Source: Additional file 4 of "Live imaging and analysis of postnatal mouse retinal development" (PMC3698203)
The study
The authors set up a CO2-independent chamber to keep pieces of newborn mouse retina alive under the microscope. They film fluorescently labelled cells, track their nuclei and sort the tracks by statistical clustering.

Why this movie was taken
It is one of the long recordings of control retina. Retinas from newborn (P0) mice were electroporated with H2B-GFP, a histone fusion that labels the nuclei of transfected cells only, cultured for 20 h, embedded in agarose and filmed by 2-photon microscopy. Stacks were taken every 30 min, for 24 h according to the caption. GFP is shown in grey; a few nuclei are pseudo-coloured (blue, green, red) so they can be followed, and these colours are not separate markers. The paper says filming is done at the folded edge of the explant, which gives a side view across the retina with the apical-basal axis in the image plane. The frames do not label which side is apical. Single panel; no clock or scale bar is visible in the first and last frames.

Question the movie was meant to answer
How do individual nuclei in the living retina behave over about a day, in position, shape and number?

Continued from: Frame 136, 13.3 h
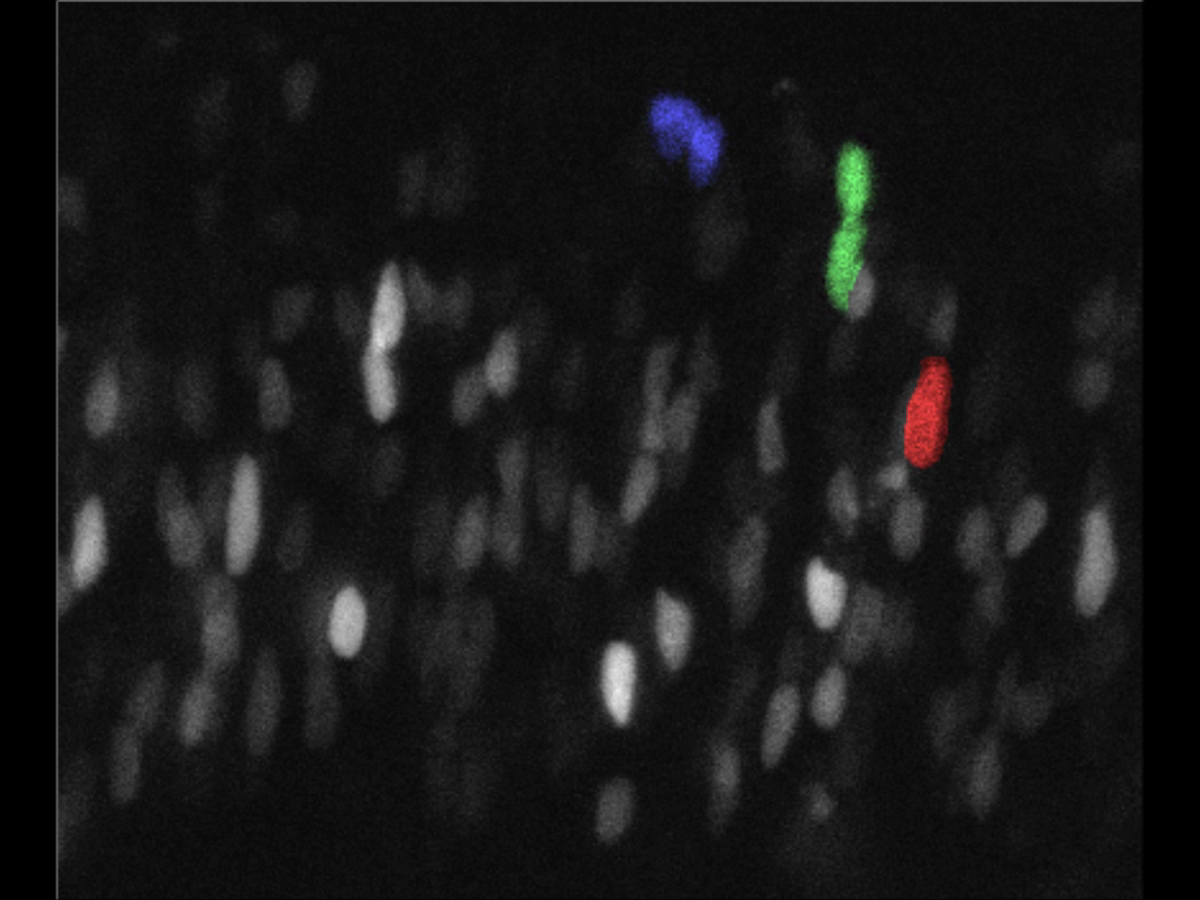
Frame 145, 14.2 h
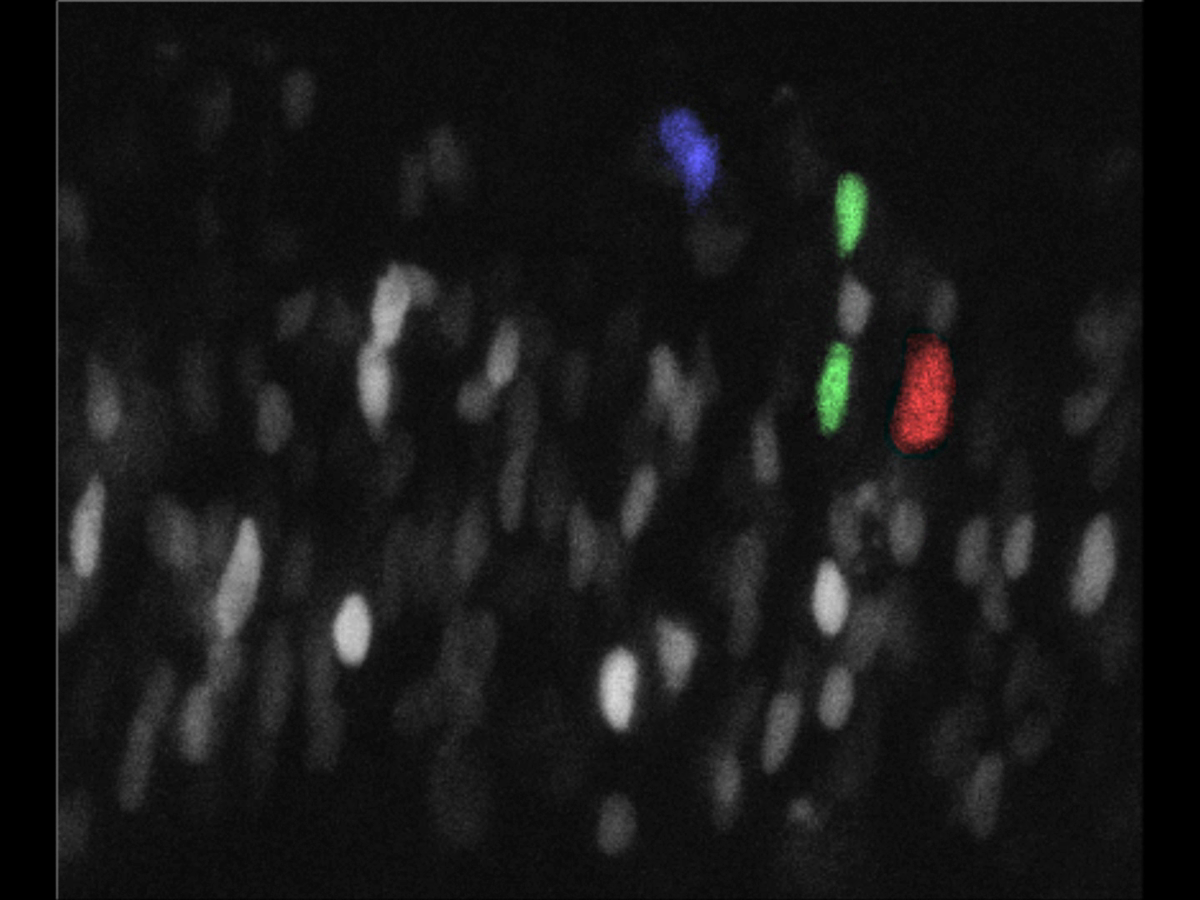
The green daughters are now separating, and unequally, which strengthens the case that the green-tracked progenitor divided. The basal daughter travels more than its own length basally and passes a labelled neighbour that barely moves, while its sister shifts less than half its length the same way. Each nucleus therefore seems to be positioned independently. Different process attachments, forces or local crowding could explain the gap, and it does not by itself show different fates. Both remain slim and similar in size, as expected of interphase nuclei.

The blue-tracked chromatin merges from two lobes into one body tapering basally, still near the apical side. Overlapping daughters or a single irregular nucleus would both fit, so its division is less secure than green's.

The red nucleus moves slightly apically and broadens again. Its outline now probably takes in the dim profile beside it, though swelling in G2 is possible. Just basal to it, small spots form a broken ring, perhaps fragments of a dying nucleus or several overlapping profiles.

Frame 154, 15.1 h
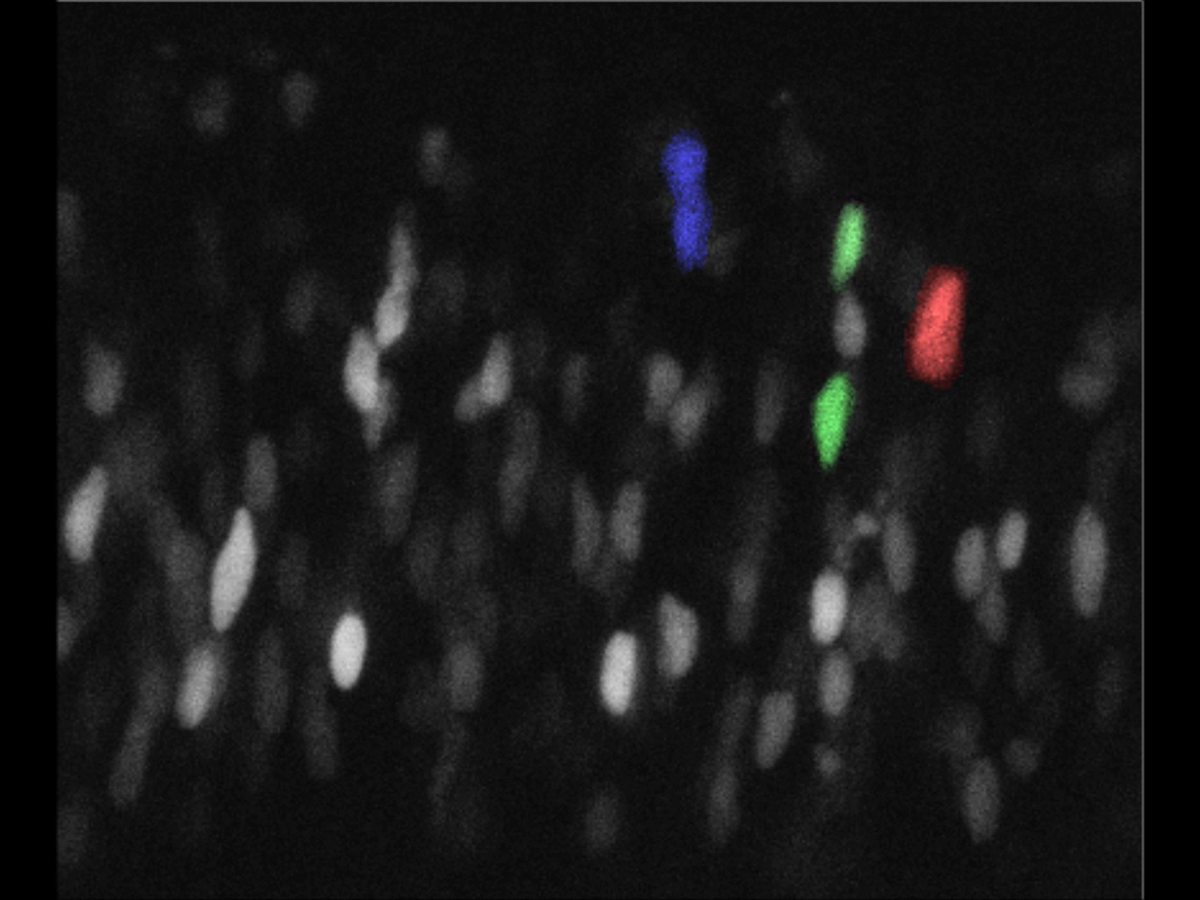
The red-tracked nucleus now speeds up apically, covering more than half its own length in one step, while the green daughters beside it move basally, so neither tissue drift nor shared jostling explains it. It had already crept about two-thirds of its length the same way since 10.7 h, so the approach began slowly. It stays elongated and smooth-edged, in interphase. A G2 run may be beginning, but one fast step is not enough to tell. The dim profile apical to it is no longer separate, probably overlapped, so part of its outline may belong to that cell.

The green daughters have stopped separating. Both move basally by about a third of a length, keeping their spacing, and the nucleus between them shifts partly with them. The fast divergence therefore gives way to slow basal drift, perhaps partly passive.

The blue-tracked chromatin lengthens into two smooth lobes joined at a waist, stacked radially and extending basally. This favours two touching daughters re-entering the tissue, and weakens fragmentation.

The broken ring of spots persists but looks less open, still compatible with cell debris or overlapping nuclei.

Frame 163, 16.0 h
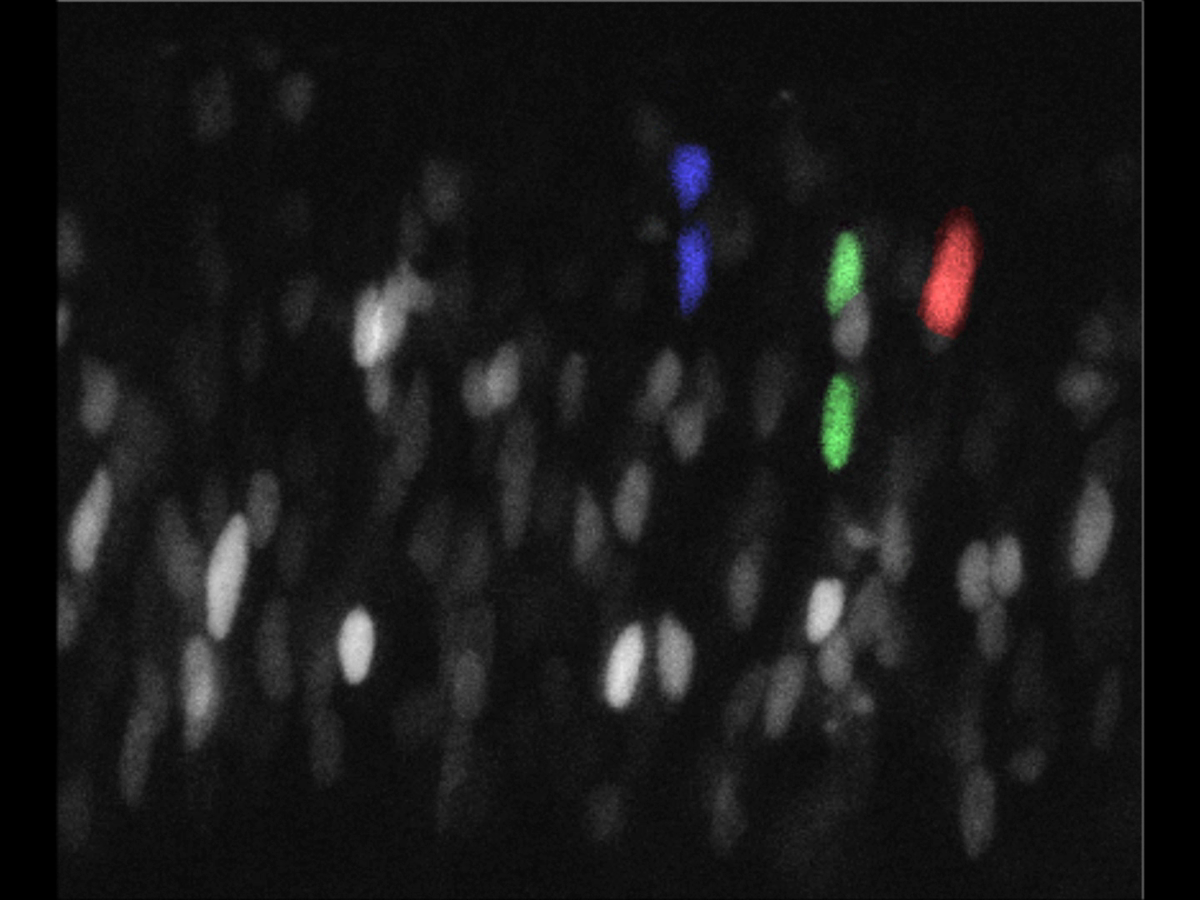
The blue-tracked progenitor now resolves into two separate nuclei, making division the best explanation for its ambiguous chromatin and fragmentation unlikely. The basal daughter moves about a third of its length basally and stays slim and tapered, while its rounder sister barely leaves the apical side. They come apart about 9 h after the mother nucleus rounded up, whereas green's daughters were apart within about 2.7 h of rounding, so nuclear departure after mitosis is not on a fixed clock. This alone says nothing about fate.

Green's apical daughter moves basally by about a third of its length and meets the intervening nucleus, which holds its depth. Its basal sister has almost stopped and lost its taper, so the gap narrows, again showing independent positioning.

The red nucleus makes a second fast apical advance, over a third of its length, strengthening the case for G2 migration. It slims and uncovers a dim profile basally, so overlap contributed to its breadth.

The ring of spots shrinks to a small remnant, favouring debris being cleared, though focus loss is possible.

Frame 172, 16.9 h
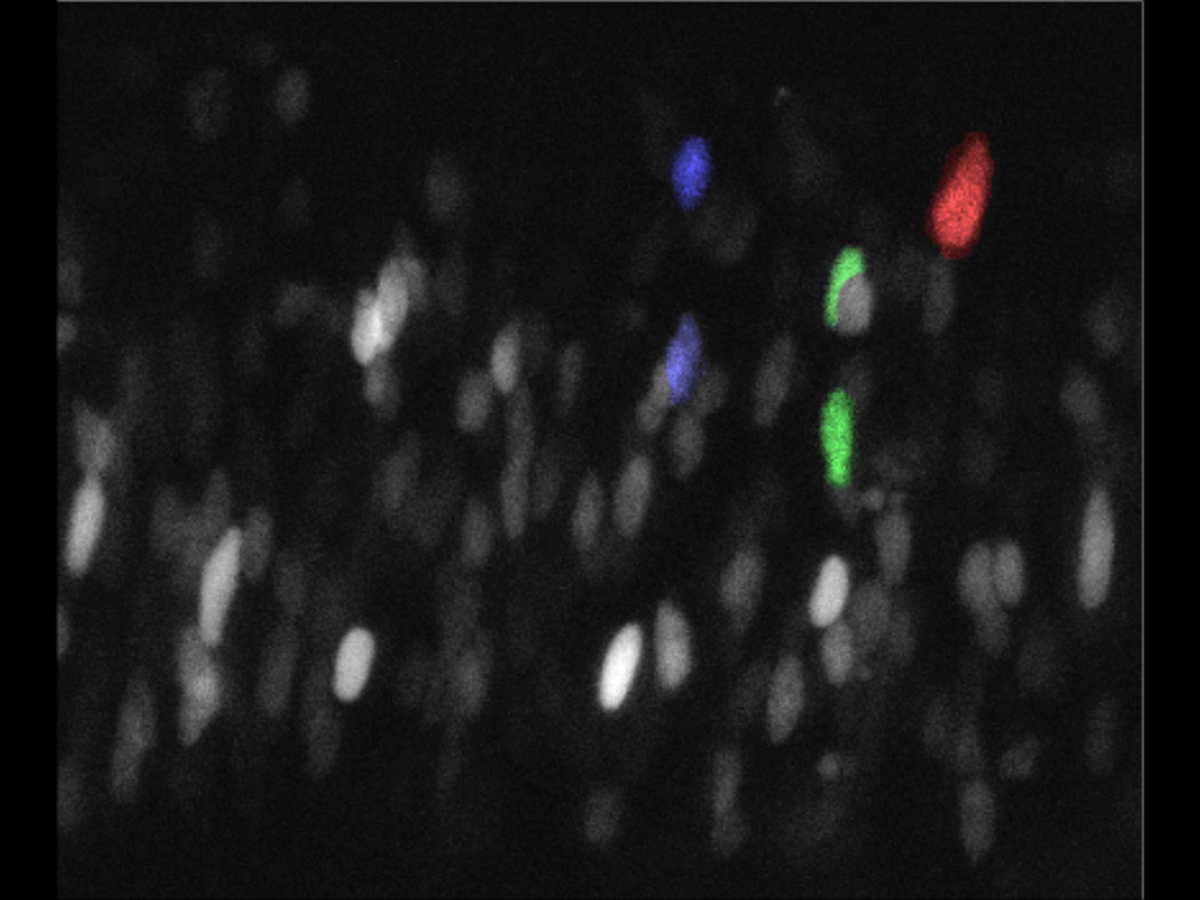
The two daughters of the blue-tracked progenitor now part decisively. The basal one travels about its own length to the apical edge of the crowded band, staying slim and overlapping neighbours that move much less, so it is not simply carried by drift. Its sister stays near the apical surface and becomes more tapered. Blue's daughters thus repeat the unequal departure seen in green's, though much later after mitosis; differences in attachment, force or crowding could explain this, and fate cannot be inferred.

The red-tracked nucleus makes a third successive apical advance, over half its length, almost reaching the depth where the other two cells condensed. This makes G2 migration the best reading. It has left the dim neighbour fully behind, so its broad basal part is probably its own shape, perhaps from G2 enlargement or squeezing. It is not yet round or visibly condensed.

Green's daughters drift slightly basally. The apical one's crescent outline reflects overlap with the intervening nucleus, which moves slightly apically.

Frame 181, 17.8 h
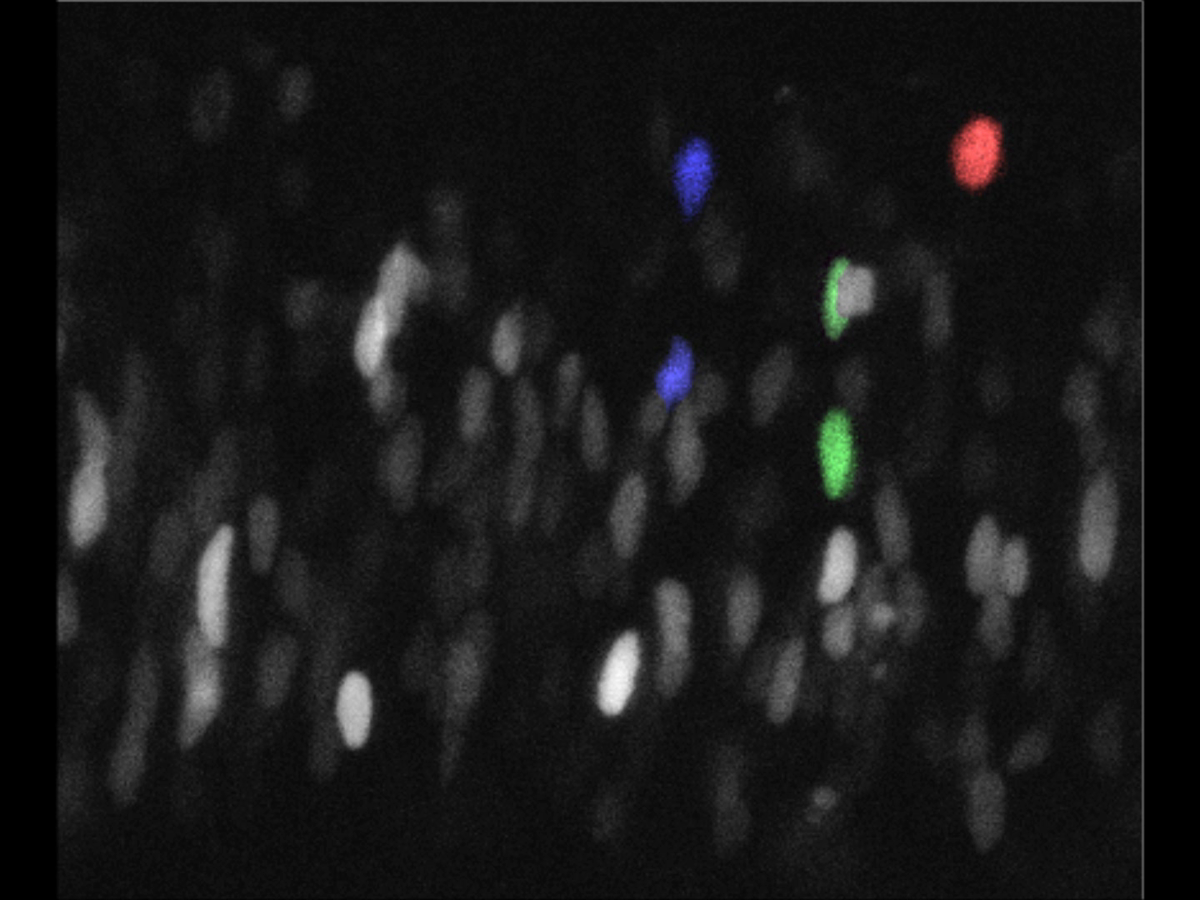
The red-tracked progenitor is now probably entering mitosis, completing the fast apical run that began around 15 h. Its nucleus changes from a long, tapered body to a compact, brighter oval, mainly because the basal end draws in by about half the former length while the apical tip advances only a little. That suggests rounding and chromatin compaction on arrival, more than further transport. It sits at or slightly beyond the depth where blue and green condensed, and leaves no dim profile behind, so its earlier breadth was probably mostly its own. With no plate or daughters visible, prophase remains an inference.

The blue daughters pause: the basal one shortens and barely advances within the crowded band, while its sister stays apical, tapering basally. Green's daughters continue their slow basal drift as the intervening nucleus slips slightly apically, again showing independent positioning.

The diffuse debris remnant below green is gone, and a bright spot now lies about a nuclear length deeper among dim nuclei. It could be displaced or engulfed debris, but separate specks have sat near the basal edge of the labelled nuclei for hours, so depth alone does not show transport.

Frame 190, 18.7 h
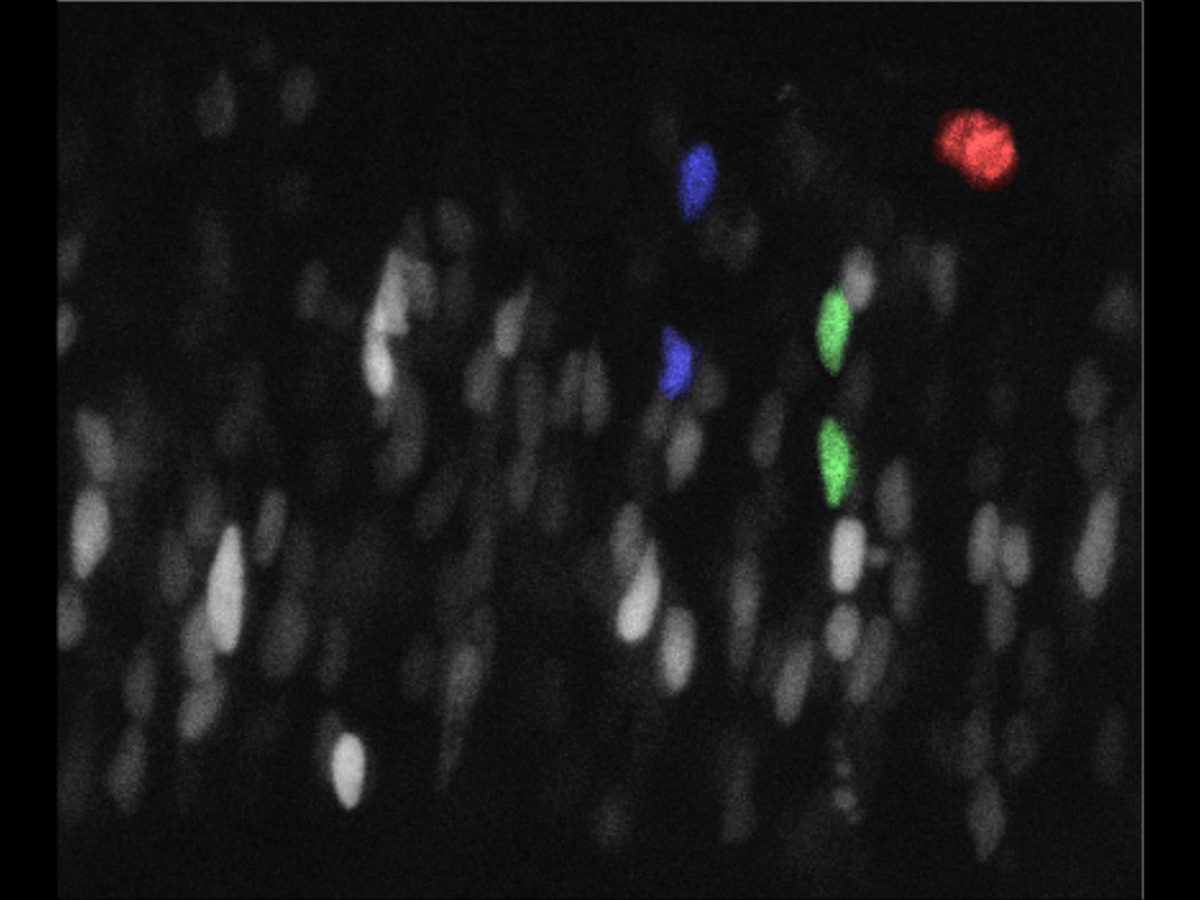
The red-tracked progenitor goes deeper into mitosis at the apical side. Its nucleus stops travelling and becomes large and round with coarse, patchy H2B signal, much like green's before it divided. Condensed chromosomes in late prophase or prometaphase fit best, though there is no plate or daughters yet. Because its profile has enlarged, the earlier shortening was probably rounding more than the chromatin compaction I suggested.

Green's apical daughter moves basally by about a third of its length while the intervening nucleus slips apically. They now separate, restoring its full outline and confirming overlap. Blue's daughters hold their depths; the basal one's indented edge could be squeezing or overlap.

In the deep band, one bright nucleus moves about its length apically and tapers that way, while another moves most of its length basally. These opposing moves rule out common drift; the first may be starting a G2 run, though one step cannot show that.

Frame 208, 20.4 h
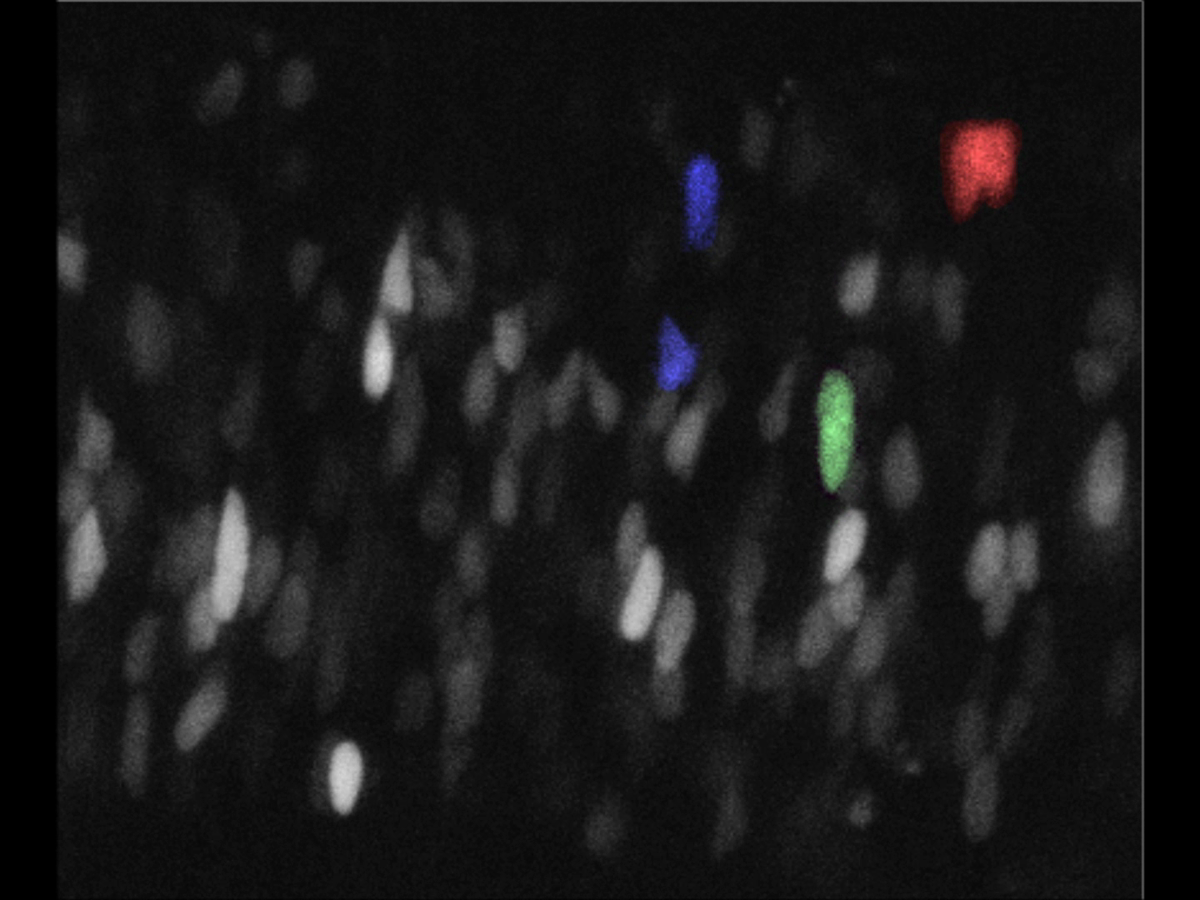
The red-tracked progenitor is probably advancing through mitosis at the apical side, but separation into daughters is not yet visible. Its round, patchy chromatin first becomes a squarish mass by 19.6 h, without moving away from the apical surface. A basal notch then appears between two unequal lobes. Two chromatin sets lying side by side and still overlapping would fit late anaphase or telophase, but a single irregular mass is also possible.

Green's daughters converge because the apical one moves basally by nearly half its length while its sister holds, until they lie end to end. They then form a single profile about 1.4 nuclear lengths long, best explained by two nuclei sliding past each other in projection, not fusing. Proximity to its sister evidently does not keep either nucleus in place.

Blue's apical daughter finally lengthens and drifts basally by about a quarter of its length. Its sister holds depth but becomes wedge-shaped, probably squeezed between crowded neighbours.

